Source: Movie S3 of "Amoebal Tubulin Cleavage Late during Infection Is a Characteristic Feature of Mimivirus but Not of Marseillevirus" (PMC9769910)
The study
The authors infect the amoeba Acanthamoeba castellanii with one of two giant viruses, Mimivirus or Marseillevirus, and compare cell shape, the actin and microtubule cytoskeleton, and the fate of the host cells during infection.

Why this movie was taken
It belongs to the live imaging of late infection. Living amoebae infected with Mimivirus were recorded between 16 and 24 h after infection. For late-stage recordings the cells were kept in PYG growth medium without agarose. The image is differential interference contrast (DIC, grey) from a Zeiss LSM 780; no fluorescence is shown in this clip. It is a single panel, cropped from a larger field stitched from tiles, so a straight seam line in the picture is a stitching artefact. The clip has 15 frames of 260 by 259 pixels. No clock or scale bar is printed, and the frame interval and the exact start time of the clip are not given.

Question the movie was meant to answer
What happens to Mimivirus-infected amoebae late in infection, and how, if at all, do new virus particles leave them?

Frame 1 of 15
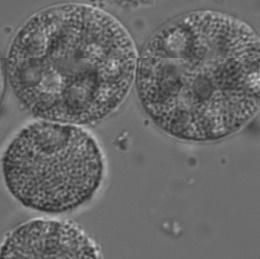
Acanthamoeba castellanii is normally a flat, crawling amoeba. Its actin-rich cortex pushes out pseudopods and spiny acanthopodia, it feeds by phagocytosis, and a contractile vacuole expels excess water. Mimivirus exploits that appetite: from other work, the virus is engulfed, opens its capsid inside the phagosome and builds a cytoplasmic factory, around which new virions about 0.7 µm across accumulate. The movie asks what becomes of a host filled with progeny, and whether virions leave by bursting, by gradual export, or hardly at all.

Here the amoebae have abandoned the crawling form. They are rounded, with no visible pseudopods or acanthopodia, as expected if infection has disrupted the actin cortex. Tightly packed granules fill their cytoplasm; their fairly uniform size, roughly a thirtieth of a cell diameter, suggests many are virions, although unlabelled DIC cannot separate these from mitochondria or storage granules. The two upper cells are larger and contain several round, smoother areas, probably vacuoles, with a viral factory possibly among them. The two lower cells, one of them only partly in view, are about a quarter narrower and more uniformly granular, so the cells may differ in swelling or stage of infection. Their boundaries still look continuous and the medium holds only scattered particles, so no mass release is evident yet.

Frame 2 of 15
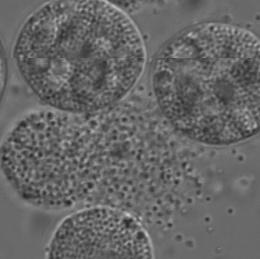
The upper of the two smaller, uniformly granular amoebae has lysed, and its contents have poured out within a single frame interval, so this is abrupt bursting rather than export of virions one by one. Its far side keeps a curved outline, while the side facing open medium has lost its boundary and a fan of particles spreads between the neighbours for about one cell diameter. That asymmetry suggests the plasma membrane failed over one region and internal pressure or swelling drove the cytoplasm out. A weakened actin cortex could contribute, though none of this is visible here. Failing water expulsion is less certain: in other work, Mimivirus-infected A. castellanii kept contractile vacuoles until just before bursting (PMC10100661).

The granules, tightly packed before, are now spaced about a quarter farther apart even inside the remaining mound, and some drift singly in the medium. Many are probably virions, but larger bodies among them suggest that organelles spill out too.

The two larger, vacuolated amoebae remain intact beside it, and so does the lower neighbour, which matches the lysed cell in size and granular texture. Being small and uniformly granular therefore did not by itself decide which cell burst. That lower neighbour has shifted by about half its diameter, perhaps pushed by the outflow or simply drifting.

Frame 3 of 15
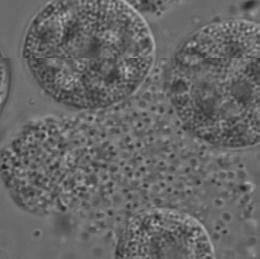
The burst amoeba keeps emptying, but the violent phase seems over: its contents are now dispersing into the medium more than being expelled. The cloud has widened and thinned, filling the gap between the two vacuolated neighbours and passing beyond the lower cell. Its particles now stand apart as similar-sized dark dots, which fits individual virions better than the crowded cytoplasm did, although mitochondria and granules must be mixed in.

Release is incomplete. Granules on the far side remain packed in a mound whose edge is becoming ragged, so leftover cytoplasmic gel, cytoskeleton or membrane probably still holds them and lets them go gradually.

The lower neighbour has moved by roughly half its diameter, and the right-hand amoeba less far. Both stay round without pseudopods, so they were probably carried by outflow or currents rather than crawling, which suggests weak attachment. Both vacuolated cells remain intact despite being bathed in the lysate, so one cell's lysis has not immediately triggered theirs.

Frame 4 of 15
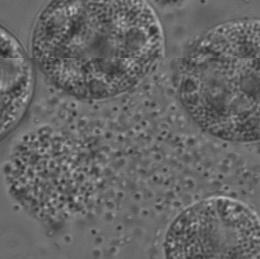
The dead amoeba has become an open heap of particles shedding into the medium. Its far side, which kept a curved outline after the burst, is now a ragged margin of separate granules, so little or no membrane still encloses it. The core stays crowded, which supports the earlier idea that residual cytoplasmic gel or cytoskeleton slows its release.

Freed particles have also entered the previously clear strip beneath the upper amoeba and are more sparsely scattered between the cells. This spread in several directions fits Brownian motion plus weak currents better than a continuing pressure-driven jet. If many are virions, passive mixing is now carrying them to neighbouring cells.

Those neighbours remain round and intact, and all have shifted, including one drifting in beside the upper cell. The upper amoeba shows two smooth, round bodies near its edge, probably vacuoles newly filled or turned into focus; its diameter is essentially unchanged, so there is no sign of swelling toward lysis.

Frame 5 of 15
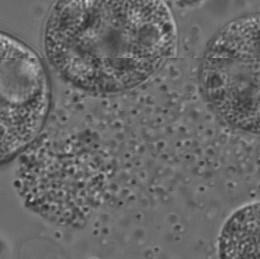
The lysed amoeba now loses material slowly. Its crowded core persists as a coherent mound, more ragged at its edge but with granules about as closely spaced as before, while freed particles thin out across the gap. Outflow driven by pressure alone would not be expected to leave so much behind once the boundary has failed, so the remaining granules are probably held in cytoplasmic gel or cytoskeletal remnants and leave as these loosen.

The intact amoebae and the mound all shift in roughly the same direction, so a current or field drift probably carries them. The lower amoeba travels much farther, still round and without pseudopods, which supports weak attachment over crawling.

The left amoeba drifts in against the mound, bringing into view a large smooth compartment with granules packed around it. This could be a swollen vacuole or the viral factory, which excludes organelles; DIC cannot decide. One of the upper amoeba's two smooth bodies is no longer distinct, so focus or cell rotation now explains it better than new vacuole filling. No second cell has lysed.

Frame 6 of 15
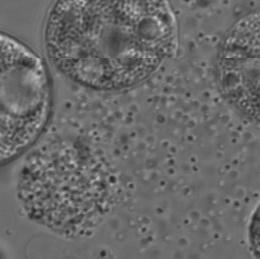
The lysate keeps spreading while its source hardly shrinks, so transport in the medium now outpaces release from the dead amoeba: the free cloud has lost about a third of its density since the last frame. The channel between the upper and right-hand amoebae widens as the right-hand cell moves off, and granules occupy it at about the same density as before, so lysate is being carried in as the space opens; others extend across most of the space toward the lower cell. The mound remains crowded and has moved only slightly, which strengthens the case for residual gel or cytoskeleton holding its contents together.

The right-hand and lower amoebae drift away from the lysate, while the upper and left cells stay nearly in place. This weakens my earlier idea of a shared field drift; local currents acting on cells that differ in attachment fit better. The moving cells show no pseudopods, so crawling is unlikely.

In the upper amoeba, a smooth round body already faintly present is now sharply outlined. Refocusing or rotation could explain that, as could vacuole filling, but the cell has not enlarged. All neighbours remain unlysed.

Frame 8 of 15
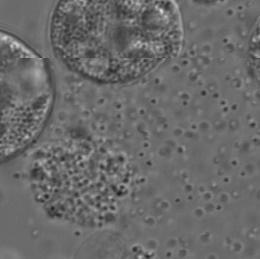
The dead amoeba holds together after its membrane has gone. Its mound drifts by about a seventh of its width yet keeps nearly the same size, its granules are about as closely spaced as before, and only the outline has become lobed, so it is neither emptying quickly nor visibly loosening inside. The pattern of granules within it does not carry over from frame to frame, so whatever binds them is probably soft enough to let them move, although focus changes could add to that. A few particles now lie just off the far side, which fits the loss of any continuous membrane there. A residual cytoplasmic gel with Brownian escape from its edge would explain this; virions sticking to one another through their surface fibrils could also hold the mound together. The free cloud has thinned to about a third of its density in frame 3, as its particles spread into open medium.

A faint, nearly granule-free round outline, dimly present below the mound since frame 5, moves independently of it. It could be a membrane bleb or empty ghost, or an out-of-focus cell.

The lower amoeba has left the view and the right-hand one nearly so, both still rounded. The upper cell's sharp vacuole blurs again, favouring focus or rotation over filling. The left cell remains intact, its granules evenly packed, as stored virions might be.

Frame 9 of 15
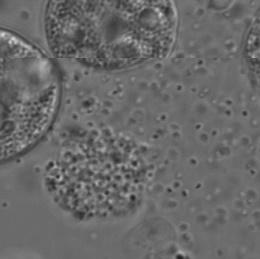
The lysed amoeba's remnant now behaves as one cohesive body. It has drifted about a sixth of its own width while keeping nearly the same size, its curved lower margin and the same close spacing of granules. Loose granules would have scattered on the way, so something still binds them: cytoplasmic gel, fibril-coated virions sticking together or, along the smoother lower side, a membrane remnant. That margin makes my claim that little or no membrane remains less certain.

The faint round body travels farther, with a dense clump of granules keeping pace at its edge, so the two may be attached. It now shows a few internal granules, which favours a bleb, swollen vacuole or largely emptied ghost, although an out-of-focus cell is still possible.

Released particles remain sparse, some paired or clustered, as incompletely dispersed virions might be. The left and upper amoebae have drifted almost into contact, with granules still densely packed inside intact boundaries. The upper cell's vacuole sharpens again, as focus or rotation would predict.

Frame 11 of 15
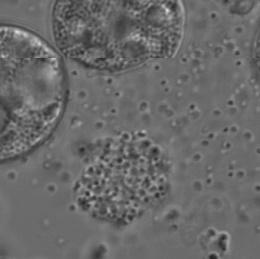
The dead amoeba now sheds little material, so lysis has given way to slow persistence of a cohesive remnant. The mound drifts by about a quarter of its width yet stays compact. Few particles remain along its side facing the cloud, where a dense release front would be expected if it were still emptying quickly. Granules bound together by gel or virion fibrils would explain this. Already-free particles keep mixing, and several now lie on the formerly clear far side.

The faint round body is harder to see but is probably still there: a thin ring lies beside the granule clump at about the same distance as before, with a smaller ring next to it. Body and clump have moved on together, which supports my suggestion that they are attached, as a ghost or bleb with some contents left at its edge would be.

The left and upper amoebae touch and drift together without bursting. In the left cell, the smooth compartment reaches farther along the cortex and the packed granules lie lower; rotation or a focus change is at least as likely as enlargement. Dark specks along its margin may be virions resting on the surface, but attachment or uptake is not shown.

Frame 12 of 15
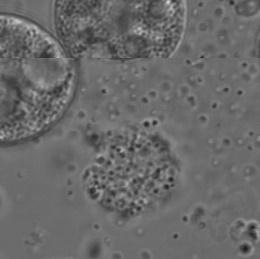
The system is in a lull between lysis events: the dead amoeba's remnant persists and the infected neighbours stay whole. The mound drifts by about a tenth of its width without shrinking, and a small clump at its edge keeps pace, so its granules still appear bound together. Two granules that sat at its upper margin now lie at or just beyond it, which would fit shedding one or two at a time, a trickle beside the initial burst.

In the left amoeba, the smooth compartment looks smaller and rounder, with a thin layer of granules between it and the cortex. This reverses its apparent spread in the last frame, so rotation or focus explains it better than vacuole growth. Densely packed granules remain inside a continuous boundary, so this cell has not released its contents.

The upper amoeba's flat lower edge coincides with the tile seam and is probably a stitching mismatch as the cell drifts, not a membrane rupture; no new granule cloud appears beneath it.

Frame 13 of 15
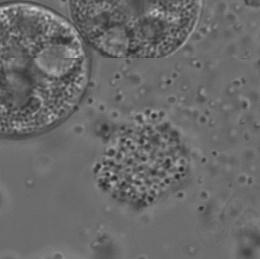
The remnant of the lysed amoeba is still holding its load: it keeps the same width while drifting about a tenth of that distance, and the small clump at its edge travels with it. The granules at its upper margin, which I read as possibly being shed, have moved with it too and now sit in a small protruding cluster, so that hint of a trickle is weakened. More granules stand out individually, through loosening of the matrix or a better focal plane, but gel or virion fibrils probably still link them.

Both neighbours remain intact and shift in roughly the same direction as the remnant, which favours bulk flow or field drift over crawling. The upper amoeba's flat edge stays at the seam as the cell moves, supporting a stitching mismatch. In the left amoeba, the smooth compartment is clearly round, and a curved-edged vesicle, possibly a vacuole, comes into view deeper inside. A freed particle touches its surface, but this frame cannot show whether it has attached.

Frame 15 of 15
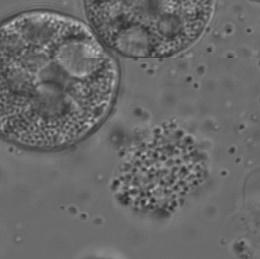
The infected system ends the clip split in two: one amoeba is lysed and its load only partly dispersed, while its neighbours stay closed and full. The remnant has drifted about a fifth of its width without narrowing, and its granules stand apart yet travel together, so gel or virion fibrils probably still bind them. The free cloud beside it is sparser, consistent with particles mixing away faster than the remnant replaces them. Four particles lie in a loose row on its far side, but their origin cannot be traced.

The left amoeba moves farther than the remnant and now presses against the upper cell, where its margin flattens slightly, suggesting a deformable surface. Several smooth compartments appear in its centre, mostly in this last frame, so rotation or refocusing is likelier than new vacuoles. Fine granules fill the rest.

The thin, nearly empty round outline at the edge of view again has a granule clump beside it and a few granules inside, so it is probably the same faint body that earlier passed below the mound. A membrane ghost or large bleb with some contents left fits it better than an out-of-focus cell, but its origin was not seen. The clip thus shows abrupt lysis with incomplete dispersal; it does not exclude slower exit from intact cells.

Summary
Mimivirus turns the amoeba into a container for its progeny. In this clip, from recordings made 16–24 h after infection (frame interval not given), all the amoebae are rounded, without pseudopods, and packed with granules that are probably mostly virions. Those that move seem to drift, which suggests weak attachment and probably a failed actin cortex, though actin is not shown.

In frame 1 every boundary is continuous. By frame 2 one of two smaller, uniformly granular amoebae has lysed and a fan of particles leaves one side, so its membrane probably failed locally, perhaps under internal pressure. The free cloud is densest in frame 3, then thins to about a third of that by frame 8 and a fifth by frame 10, so most escape comes early and mixing outruns later release. From frame 4 to frame 15 a remnant about as wide as the original cell keeps its size and granule spacing while drifting as one body, probably bound by cytoplasmic gel or virion fibrils. No neighbour that stays in view lyses; two drift into contact by frame 11.

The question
The movie answers partly. One infected amoeba releases its contents by lysis, between frames 1 and 2, and the particles then disperse. Many nevertheless stay in the remnant through frame 15, so lysis frees only part of the load by then. Other amoebae stay rounded, full and intact, so cells in the same field differ in fate or timing; in another study with ten viruses per cell, half of the A. castellanii had lysed only by about 30 h (PMC11285858), so intact neighbours at this stage are expected. In companion Movie S4 a granular body sheds particles and shrinks to about half its width, so slower release also occurs, though the authors' legend calls it rare. Three limits remain: unlabelled DIC cannot prove that the particles are virions, a single lysis gives no frequency, and slow export from intact cells could go unseen. With no frame interval, "abrupt" means only within one interval, and the trigger is not visible.

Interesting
1. The lysed remnant holds together from frame 4 to frame 15, although the granule pattern inside it mostly changes between frames, so the binding may be soft. It could deliver clumped virions to a grazing amoeba as one large meal. Cohesion is fairly certain; its cause is not. Labelled capsids, with protease or DNase treatment or fibril-deficient virus, would separate virion fibrils from cytoplasmic gel.

2. A small, little-vacuolated amoeba lysed while larger, vacuolated neighbours survived. Vacuoles might buffer osmotic swelling, or the cells may be at different stages. The evidence is weak: a lower neighbour of the same size and texture stayed intact until it left the view in frame 7. Tracking many synchronised cells in media of different osmolarity, with a factory marker, would test it.

3. A thin, nearly empty round outline appears near the lysate from frame 5 and, from frame 8, moves with a granule clump at its edge, probably the same body to frame 15. It may be a bleb or ghost, which would mean that membrane can separate from contents. Confidence is low, since its origin was not seen and it fades in some frames. A plasma-membrane dye with z-stacks through lysis would settle it.

